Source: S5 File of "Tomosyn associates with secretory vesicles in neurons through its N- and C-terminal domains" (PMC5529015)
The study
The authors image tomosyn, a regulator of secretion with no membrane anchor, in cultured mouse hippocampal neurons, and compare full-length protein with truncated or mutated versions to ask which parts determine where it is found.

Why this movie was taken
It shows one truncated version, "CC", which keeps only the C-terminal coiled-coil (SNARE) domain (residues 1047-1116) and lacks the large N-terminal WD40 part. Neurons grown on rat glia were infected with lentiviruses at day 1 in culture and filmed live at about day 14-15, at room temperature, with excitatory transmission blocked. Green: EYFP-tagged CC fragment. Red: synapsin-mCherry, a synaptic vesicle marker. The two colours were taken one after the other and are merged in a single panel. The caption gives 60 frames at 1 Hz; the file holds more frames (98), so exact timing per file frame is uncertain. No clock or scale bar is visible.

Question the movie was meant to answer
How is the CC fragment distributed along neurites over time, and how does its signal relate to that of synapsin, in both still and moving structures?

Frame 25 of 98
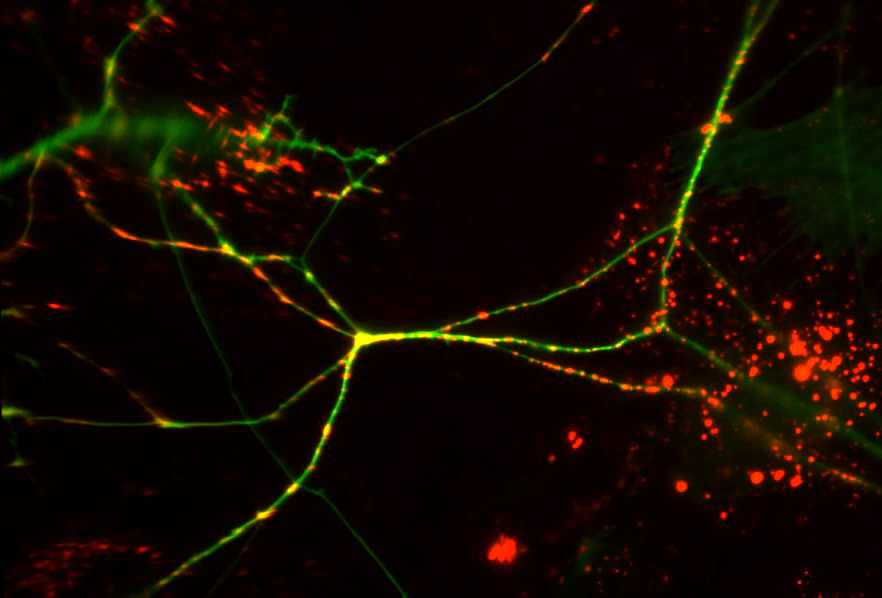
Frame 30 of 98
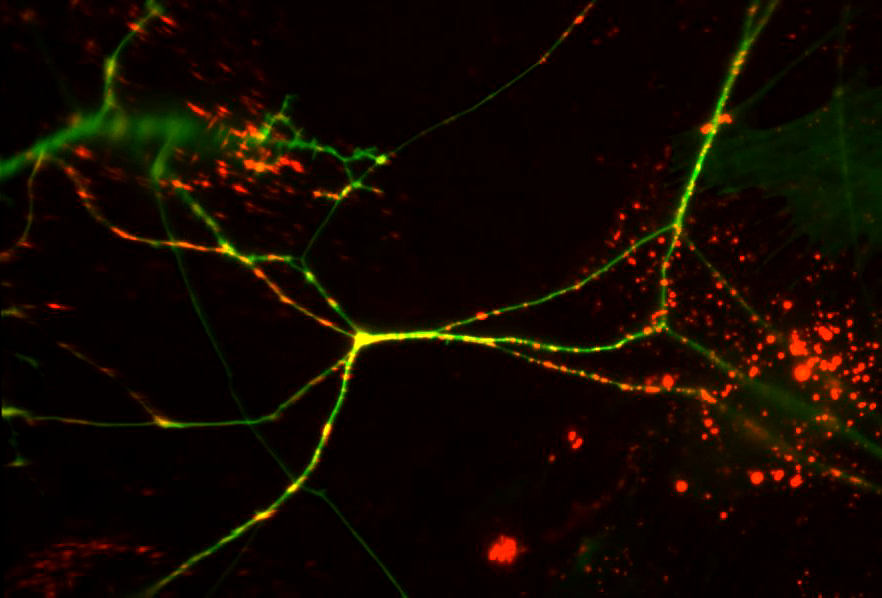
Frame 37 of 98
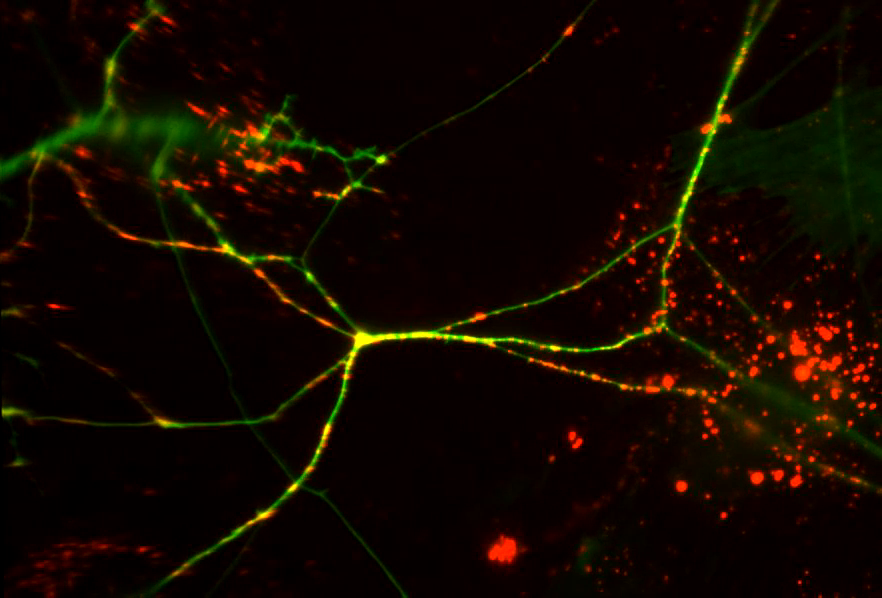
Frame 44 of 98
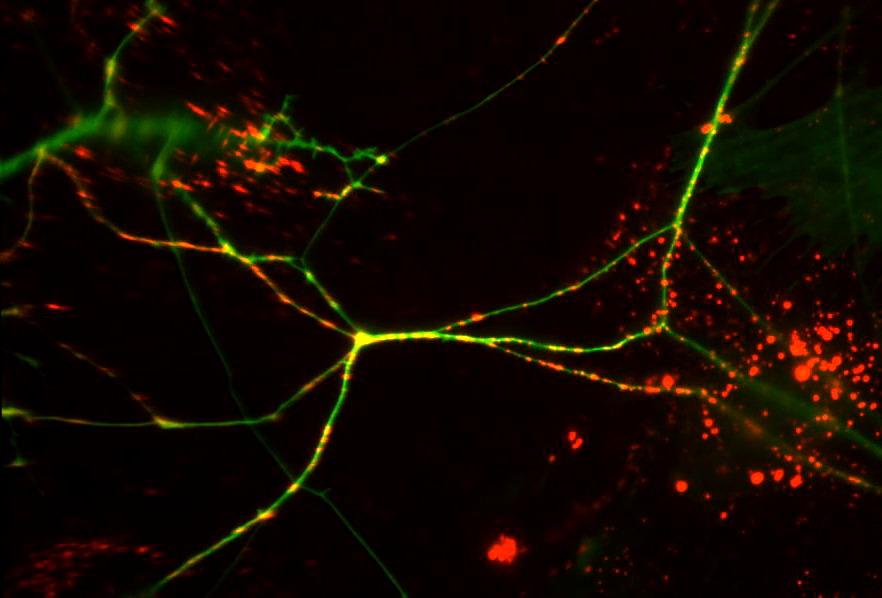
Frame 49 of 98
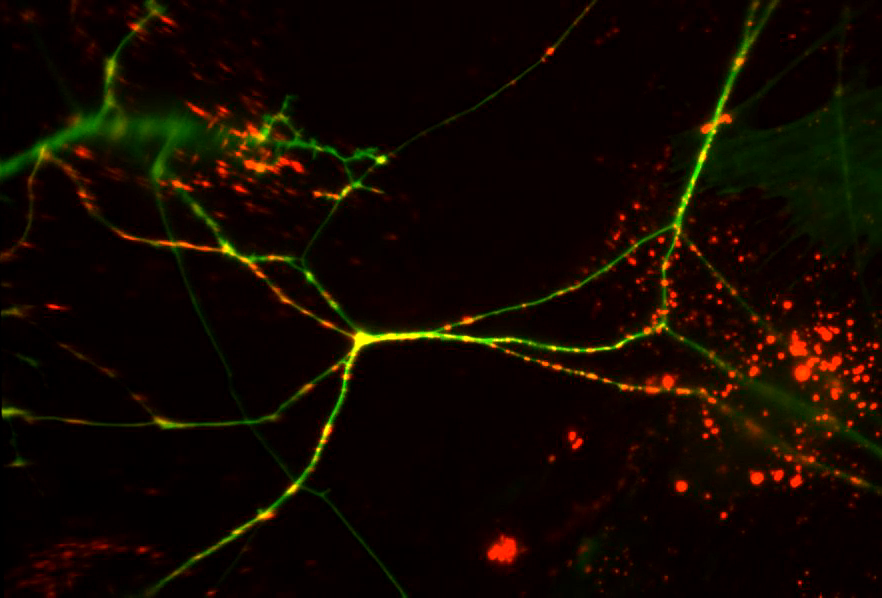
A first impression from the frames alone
The main CC-negative test cargo could be a degradative organelle rather than a synaptic vesicle packet. In the frames, the packet is compact and becomes rounder. It never reverses over about 75 file frames, passes synapsin beads without lasting merger, and carries synapsin-mCherry with no clear CC peak. From established knowledge, mCherry resists lysosomal breakdown, EYFP is quenched by acid, and axonal autophagosomes or late endosomes move mostly one way, toward the soma. The CC-free round bodies over glia have the same synapsin-channel-only look. My inference is that a degradative carrier holding synapsin-mCherry would lack an EYFP peak whether or not CC binds vesicles, so the movie's cleanest evidence against co-transport may test the wrong cargo. A true vesicle packet remains equally possible.

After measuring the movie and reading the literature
The "CC-negative" moving packet does carry green signal
One bright red packet thought to lack the green-tagged fragment has a green signal trailing just behind it, farther when it moves faster, as expected if the two colours are photographed a fraction of a second apart, so it is not evidence for an acidic waste-carrying organelle, although what the packet is remains untested.

What cannot be tested comes first: the movie has no lysosome, autophagosome or second vesicle marker, no neutralisation and no traced soma, so the packet's identity and whether 'inward' means retrograde stay open.

The packet itself is real, and it is a single example. It runs 204 px over 45 distinct frames (the file repeats images), at a mean 4.6 px per frame, without a true reversal. It passes a still bead unchanged. It does not steadily become rounder, and its red is clipped.

The key claim, that it lacks a CC peak, fails. Under the red peak, green is about what red leaks into green in the display, which explains the impression. But green is higher behind the packet than ahead while red is nearly symmetric. The leak-corrected green lies behind in 40 of 43 frames, and in 21 of 21 fast ones; the lag grows with speed (rho 0.65; none of 42 circular shifts reaches it). Fifteen still red bodies measured the same way show no such asymmetry, and red-only bodies pasted onto this axon reach it in 1% of 90 trials. The simplest cause is sequential exposure, stated in the Methods, with EYFP first, which I infer. Trailing green also occurs in both travel directions and in four of four other movies.

Several measurements are weaker or point the other way. A lag of 1.4 px remains in the four paused frames, so a small fixed offset probably adds to it. Across tracks, speed and lag correlate weakly (0.27 here, 0.25 in the full-length movie). At whole-pixel resolution 21 of 41 tracks here show no lag. One fast outward packet on the same axon has green at zero lag. Five of 41 tracks have almost no corrected green, so moving synapsin puncta without CC may well exist, as the paper reports.

The seen part is thus narrow: this packet carries an EYFP-channel signal. Untested: whether CC is bound to vesicles or only fills a swelling, and what the cargo is. The idea that an acidic carrier hides EYFP loses its main evidence here; a neutral, early autophagosome is not excluded. Autophagosomes do move mostly retrogradely, and SV and lysosomal proteins mostly travel separately, so the general caution is fair but ordinary.

The nearest work is the source paper, which already counts EYFP-negative synapsin puncta over 37 CC cells; its conclusion does not rest on this packet. What is left is a technical note: in this merged movie a fast packet can look single-coloured because the two exposures are offset in time.

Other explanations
1. Acid-quenched degradative carrier: about 6%. For: one packet, one-way, compact, bright. Against: its premise of absent EYFP fails in 40 of 43 frames. One-way running is not distinctive: several smaller tracks here have straightness >=0.9. Needs LC3/LAMP1, neutralisation and polarity, none available. A neutral early autophagosome keeping EYFP is not excluded.
2. Synaptic vesicle or recycling packet with CC: about 60%, favoured by the synapsin marker only; untested.
3. Synapsin-rich cargo in a local swelling filled by free EYFP-CC: about 25%; untested, gives the same green peak.
4. Fixed colour offset alone: unlikely; trailing occurs in both directions and grows with speed, but a small fixed part probably exists.
5. Display leak alone: unlikely; 15 still bodies average -1.5 and 90 pasted bodies -5 in asymmetry against 68, with 1% of pasted trials as high.
6. Likeness to glial red bodies: weak. They show leak only, with no trailing green; the packet differs. Their nature is not stated in what I read.

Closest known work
Nearest: PMC5529015 (source, opened). Same movie and construct; reports EYFP-negative moving synapsin puncta and sequential imaging. Left as new: only that this packet's green is displaced and present, a technical correction.
PMC7478246 (opened by passage): in rat hippocampal axons most anterograde lysosomal and SV proteins move in separate carriers; about 5-25% of SV-protein vesicles also hold LAMP1; channels also taken sequentially. Same cargo question; differs in membrane markers and no tomosyn.
PMC11455771 (opened by passage): mRFP-LC3 puncta 22% retrograde, 7% anterograde, retrograde 0.23 um/s; differs in LC3 label and known polarity.
PMC5662736 (opened by passage): vesicle autophagy in motoneurons; no moving red-only packet found in the passage seen.
PMC3931630, PMC4207750 (abstracts only): mCherry release and acid quenching in lysosomes; EGFP still glows weakly near pH 6.
PMC5132087 (opened, my search words gave no match).

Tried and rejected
Green measured only under the red peak seemed to support the reader; rejected after resolving the profile along the motion. My earlier claim that the packet is CC-poorer per synapsin than small packets is withdrawn: the central excess of the small outward packet sits at zero lag and may be leak. Small outward packets on this axon: 12, 6 and 3 frames, none shows a clear lag; the slow inward one (15 frames) has a weak green tail behind. Steady rounding rejected. A check gave no output. Five of 41 tracks here (3 of 64 in S1) have leak-corrected green <=2 levels, including a long bright one (478,315 to 372,334), so CC-negative moving puncta may exist, as the paper says.

